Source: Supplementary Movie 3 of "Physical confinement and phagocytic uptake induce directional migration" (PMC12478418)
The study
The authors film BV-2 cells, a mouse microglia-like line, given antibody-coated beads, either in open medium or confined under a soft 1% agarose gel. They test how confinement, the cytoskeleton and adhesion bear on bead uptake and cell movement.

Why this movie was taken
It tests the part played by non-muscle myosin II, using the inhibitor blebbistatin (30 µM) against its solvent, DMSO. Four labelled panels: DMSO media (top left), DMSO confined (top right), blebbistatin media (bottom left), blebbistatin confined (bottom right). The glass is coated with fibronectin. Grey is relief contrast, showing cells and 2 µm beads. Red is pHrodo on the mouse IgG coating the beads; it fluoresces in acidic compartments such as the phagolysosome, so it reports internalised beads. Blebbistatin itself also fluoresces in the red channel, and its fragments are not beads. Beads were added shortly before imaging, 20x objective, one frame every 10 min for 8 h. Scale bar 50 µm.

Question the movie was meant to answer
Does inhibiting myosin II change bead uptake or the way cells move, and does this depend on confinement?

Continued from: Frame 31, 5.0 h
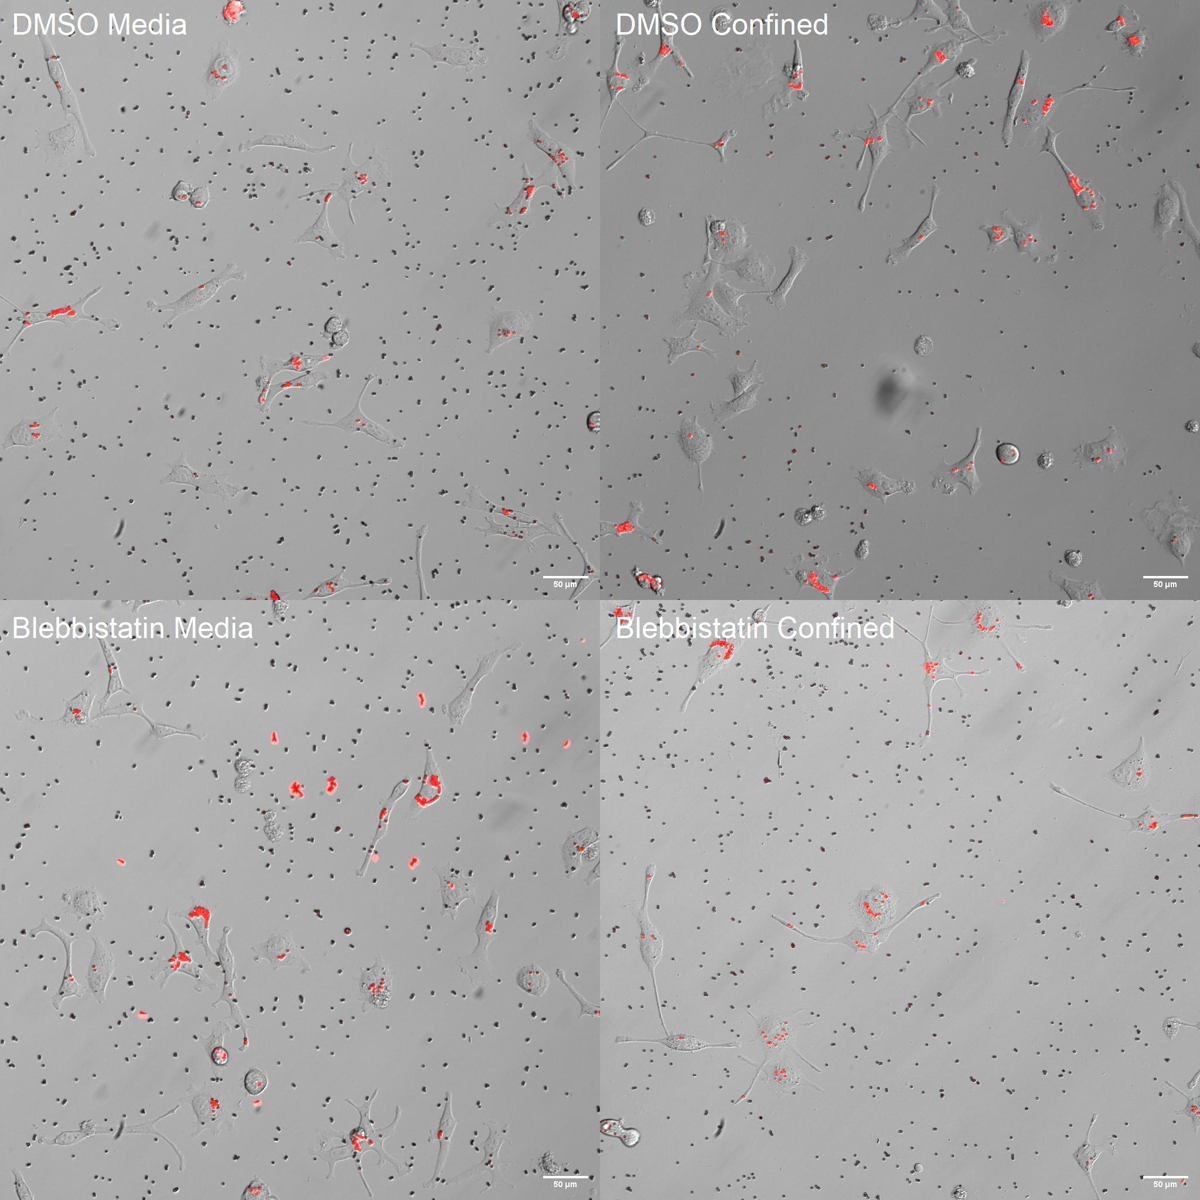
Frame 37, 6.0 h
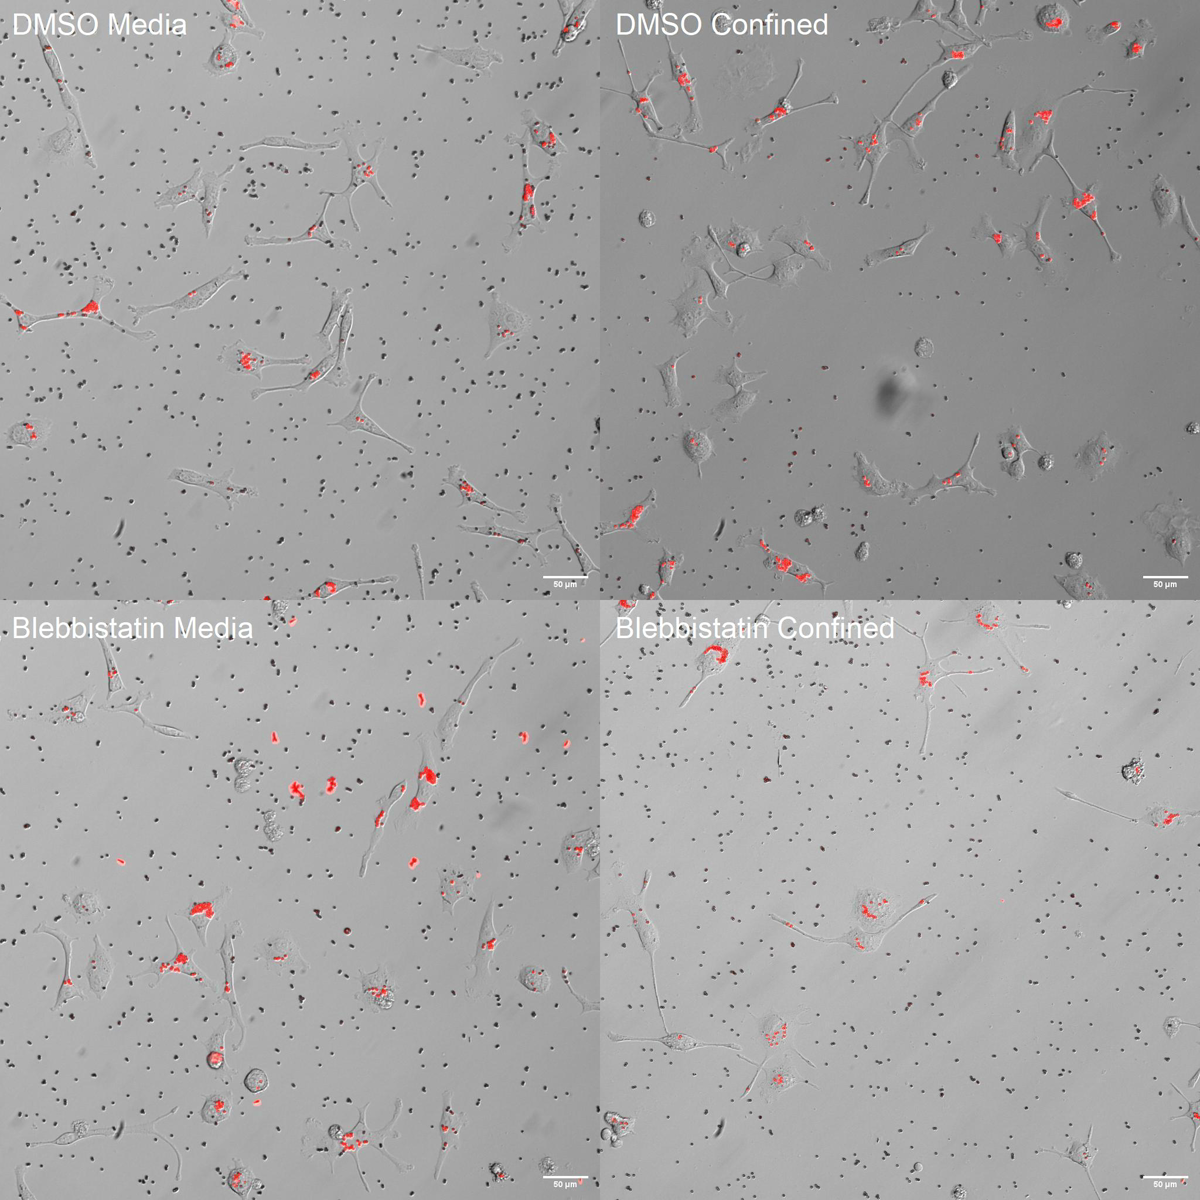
Division and respreading keep setting the control cells apart, but not all control divisions are tidy. In DMSO media, rounded pairs become flattened daughters, one of them within about 30 min. Under agarose, a round DMSO cell splits into three lobes at about 5.5 h; two flatten while the third stays a small, bead-bearing sphere. In other cells, squeezing during mitosis raises the share of divisions with three or more daughters (PMC3382600), so the agarose roof may contribute. A bead-laden pair respreads.

Under confined blebbistatin, the waisted cell narrows to a thin bridge at about 5.2 h, then both halves bleb vigorously and resolve into smooth round lobes plus a bead-bearing body that puts out a lamella. Blebs usually need myosin-driven cortical pressure, so inhibition is probably incomplete. A separate flat cell collapses within about 10 min into a compact, knobbly mass, and a branched cell in blebbistatin media does the same, which suggests death. In media, the bead-bearing round cell remains undivided.

The confined forked cell advances roughly 15 µm with its rear tether still attached, and the spindle opens a broad new lamella and starts forward without releasing its tail. The arc-shaped cell hardly moves. In blebbistatin media, the ring of beads splits into two clumps as its cell elongates.

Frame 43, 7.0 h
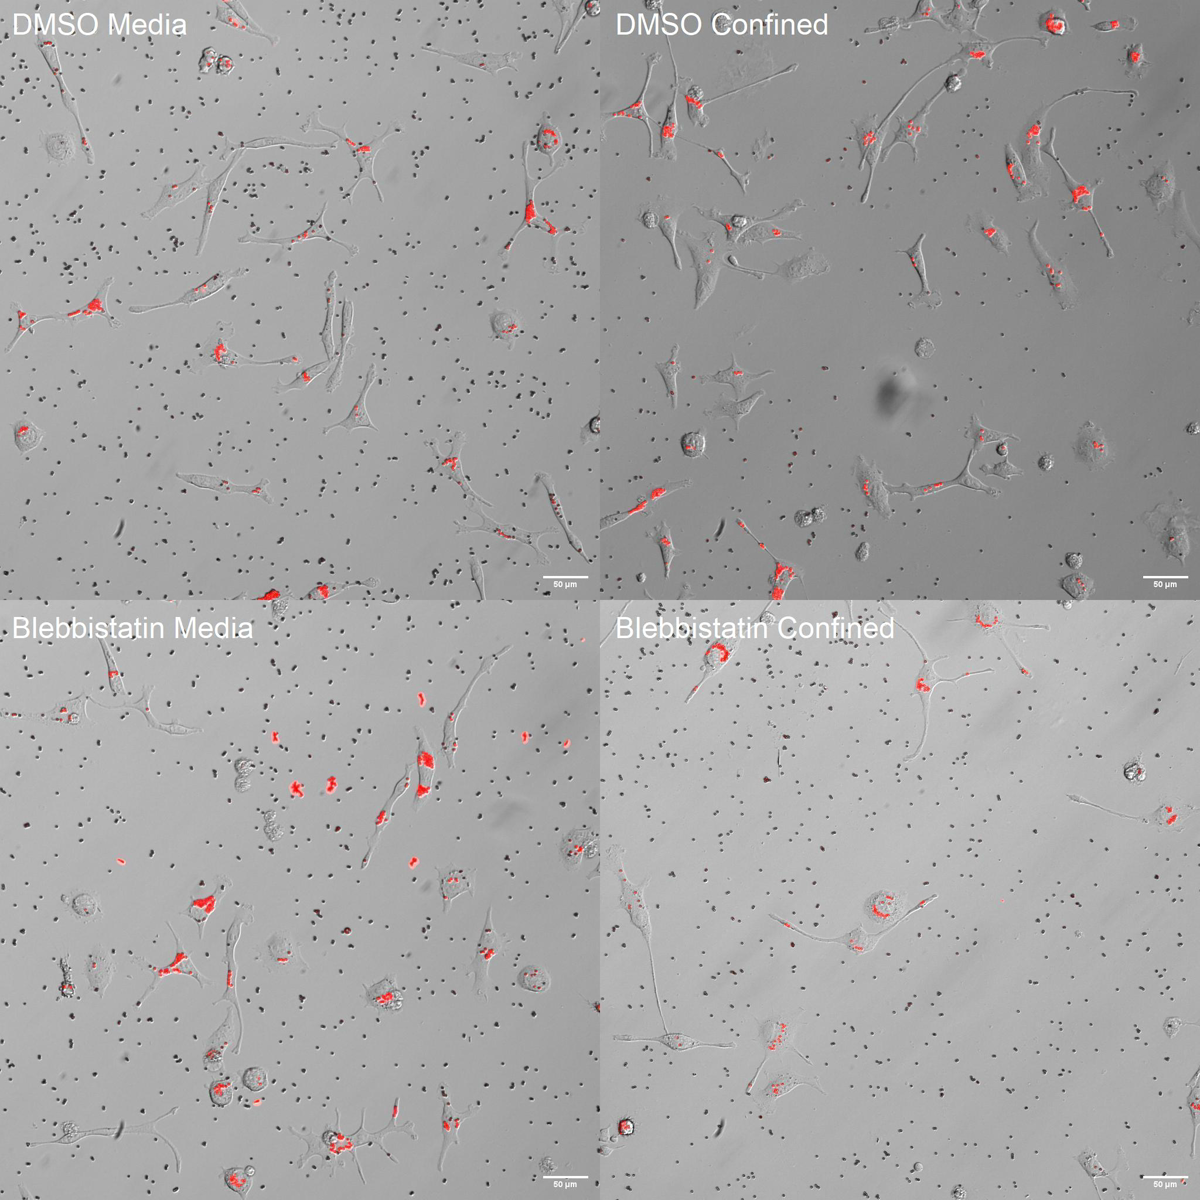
Control cells keep remodelling and dividing, while several blebbistatin-treated cells shrink without recovering. In DMSO media, a bead-bearing rounded cell becomes a pair in the last 10 min or so, and under agarose a bead-laden domed control divides at about 6.8 h. Not every control that rounds completes division in this window: a flat media cell and another domed confined cell both contract early and remain single at 7.0 h.

Under agarose with blebbistatin, the lobes left by the earlier pinching cell separate. Some flatten into small, thin cells, one with a fine process, while the bead-rich body rounds and turns compact and spiky, so partition happened but the products fare unevenly. In blebbistatin media, an elongated cell collapses within about 20 min into a dark, knobbly remnant. This favours death over delayed mitosis, perhaps through drug or light toxicity, though no death marker proves it.

The confined blebbistatin spindle carries its body forward roughly 25–30 µm yet keeps a tail over 100 µm long, and the arc-shaped cell hardly moves. Long processes are not themselves a blebbistatin effect: one bead-laden confined control draws out a roughly 70 µm bead-tipped process, and another has kept a tail anchored at the same point since 4.0 h, now over 100 µm long. In blebbistatin media, bright material extends along a branched cell's arm, so intracellular transport probably continues.

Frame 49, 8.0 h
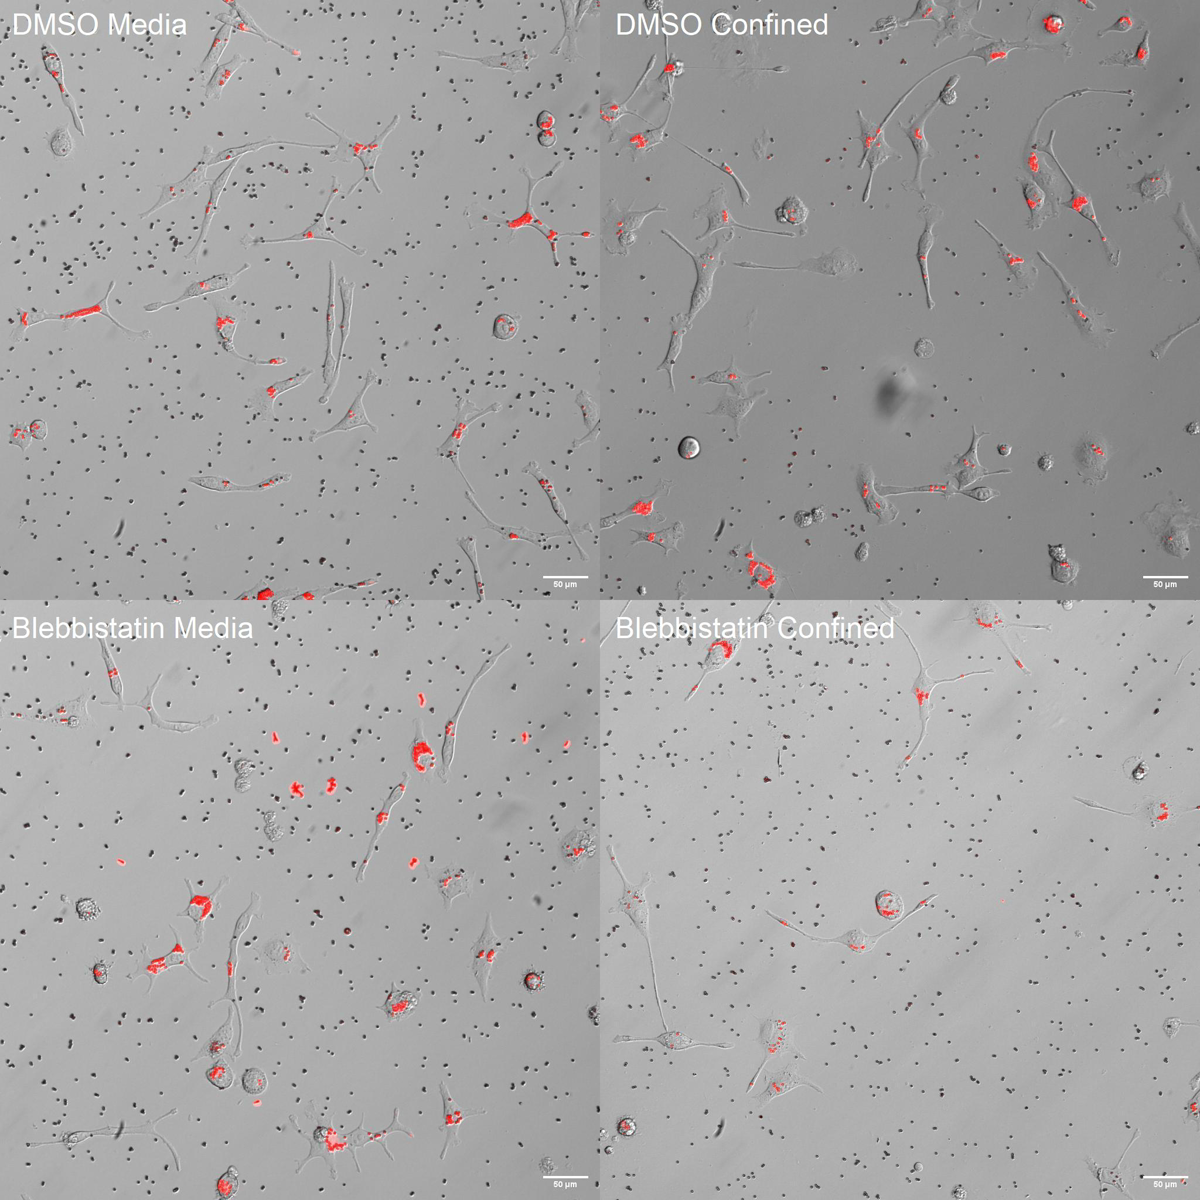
Process retraction does not cleanly separate control from myosin-inhibited cells. The confined DMSO cell that had drawn out a roughly 70 µm bead-tipped process pulls it back progressively and gathers its bright beads around the body. Other confined controls, however, keep long trailing processes through the hour, including one over 100 µm long with its far end fixed. Under confined blebbistatin, the arc-shaped, spindle and forked cells also keep theirs and shift little. Beads still reach the end of one such process, probably by microtubule transport.

In DMSO media, two bead-bearing rounded cells become pairs, with bright beads in both daughters. A confined DMSO cell that had been contracting becomes fully round only at about 7.7 h and shows a plate-like bar, so it is probably just entering division. A bead-laden confined blebbistatin cell rounds up late, too recently to judge.

Death becomes more convincing under blebbistatin. The knobbly confined cell swells a clear balloon at about 7.3 h and its pHrodo signal fades, as expected if the membrane ruptures and phagosomes lose their acid. In blebbistatin media, at least two broad, round cells shrink into dark, compact bodies.

Overall, bead-bearing cells persist in all four conditions. Myosin II inhibition does not abolish uptake here; its rate would need counts per cell and per bead encounter.

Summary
BV-2 cells probably bind the IgG-coated beads through Fc receptors, engulf them with actin-driven cups and acidify them, which brightens pHrodo. Only a few cells held bright beads at 0 h. By 1–2 h bead-bearing cells were present in all four conditions. Bright area kept rising in both controls to 8 h, but levelled off at about 4 h under agarose with blebbistatin. Beads settling in media raised encounters there throughout.

Confined controls began domed, then spread, branched and polarised by 2 h. Controls divided and respread from about 1.5 h in media and 2.8 h under agarose. One confined control retracted a roughly 70 µm process between 7 and 8 h, while another kept a tail from 4 to 8 h.

Under agarose with blebbistatin, cells drew out by 1–2 h into spindles and arcs. The arc stayed put; the forked cell and later the spindle moved their bodies while thin tails stayed attached. This fits continued protrusion with slow, selective retraction. Blebbistatin media stayed mixed: some round cells flattened or elongated, and others collapsed, from about 0.3 h onward.

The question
The movie answers this partly. Uptake does not require full myosin II activity: bead-bearing cells appear in both blebbistatin panels by 1 h and persist to 8 h, and in one blebbistatin media cell beads can be followed into a ring around the nucleus. In RAW macrophages, blebbistatin likewise left uptake little changed but left many cups nearly closed (PMC8585483). Bright area per cell at 8 h looks similar under confined blebbistatin and in the controls by rough hand count, but the confined blebbistatin field began with about twice the free beads of the confined control and ended with about three times as many. The rate per encounter is therefore unknown, and in blebbistatin media drug fluorescence adds to pHrodo.

Movement seems reduced with or without agarose. From 2 h on, cell-covered area overlapped itself after 2 h by about 60% in both blebbistatin fields and 47% in both controls. No dependence on confinement is evident, but stationary dead cells contribute to the overlap, and there is one field each. Long spindles and lasting tails also occur in confined DMSO cells, so shape alone does not report the drug. Tracking and replicate fields are needed.

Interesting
Confined cells may divide abnormally. At least two DMSO controls under agarose split into three lobes (2.8 and 5.5 h; in one, a lobe merged back), while the media divisions followed gave two daughters. Squeezed cells elsewhere show multi-daughter division and re-fusion (PMC3382600). I am fairly sure of the lobes, not the cause. Film chromatin and spindles under gels of several stiffnesses.

Phagosomes can be shared unequally at division. A bead-laden confined control gave most bright beads to its smaller daughter at about 3.8 h, while media pairs at 8.0 h had beads in both. Daughters might differ in later appetite. Count beads per daughter with a nuclear marker.

One confined blebbistatin cell pinched, blebbed and broke into several bodies between 4.5 and 7 h, so inhibition was probably incomplete; blebbistatin precipitates slowly above 10 µM (PMC4886532). Other cells collapsed within 10–20 min, and one ballooned and lost pHrodo signal, so death is likely. Blebbistatin is toxic by itself and under light below 500 nm (PMC4886532). Use chromatin and death markers, para-aminoblebbistatin and an unilluminated control.

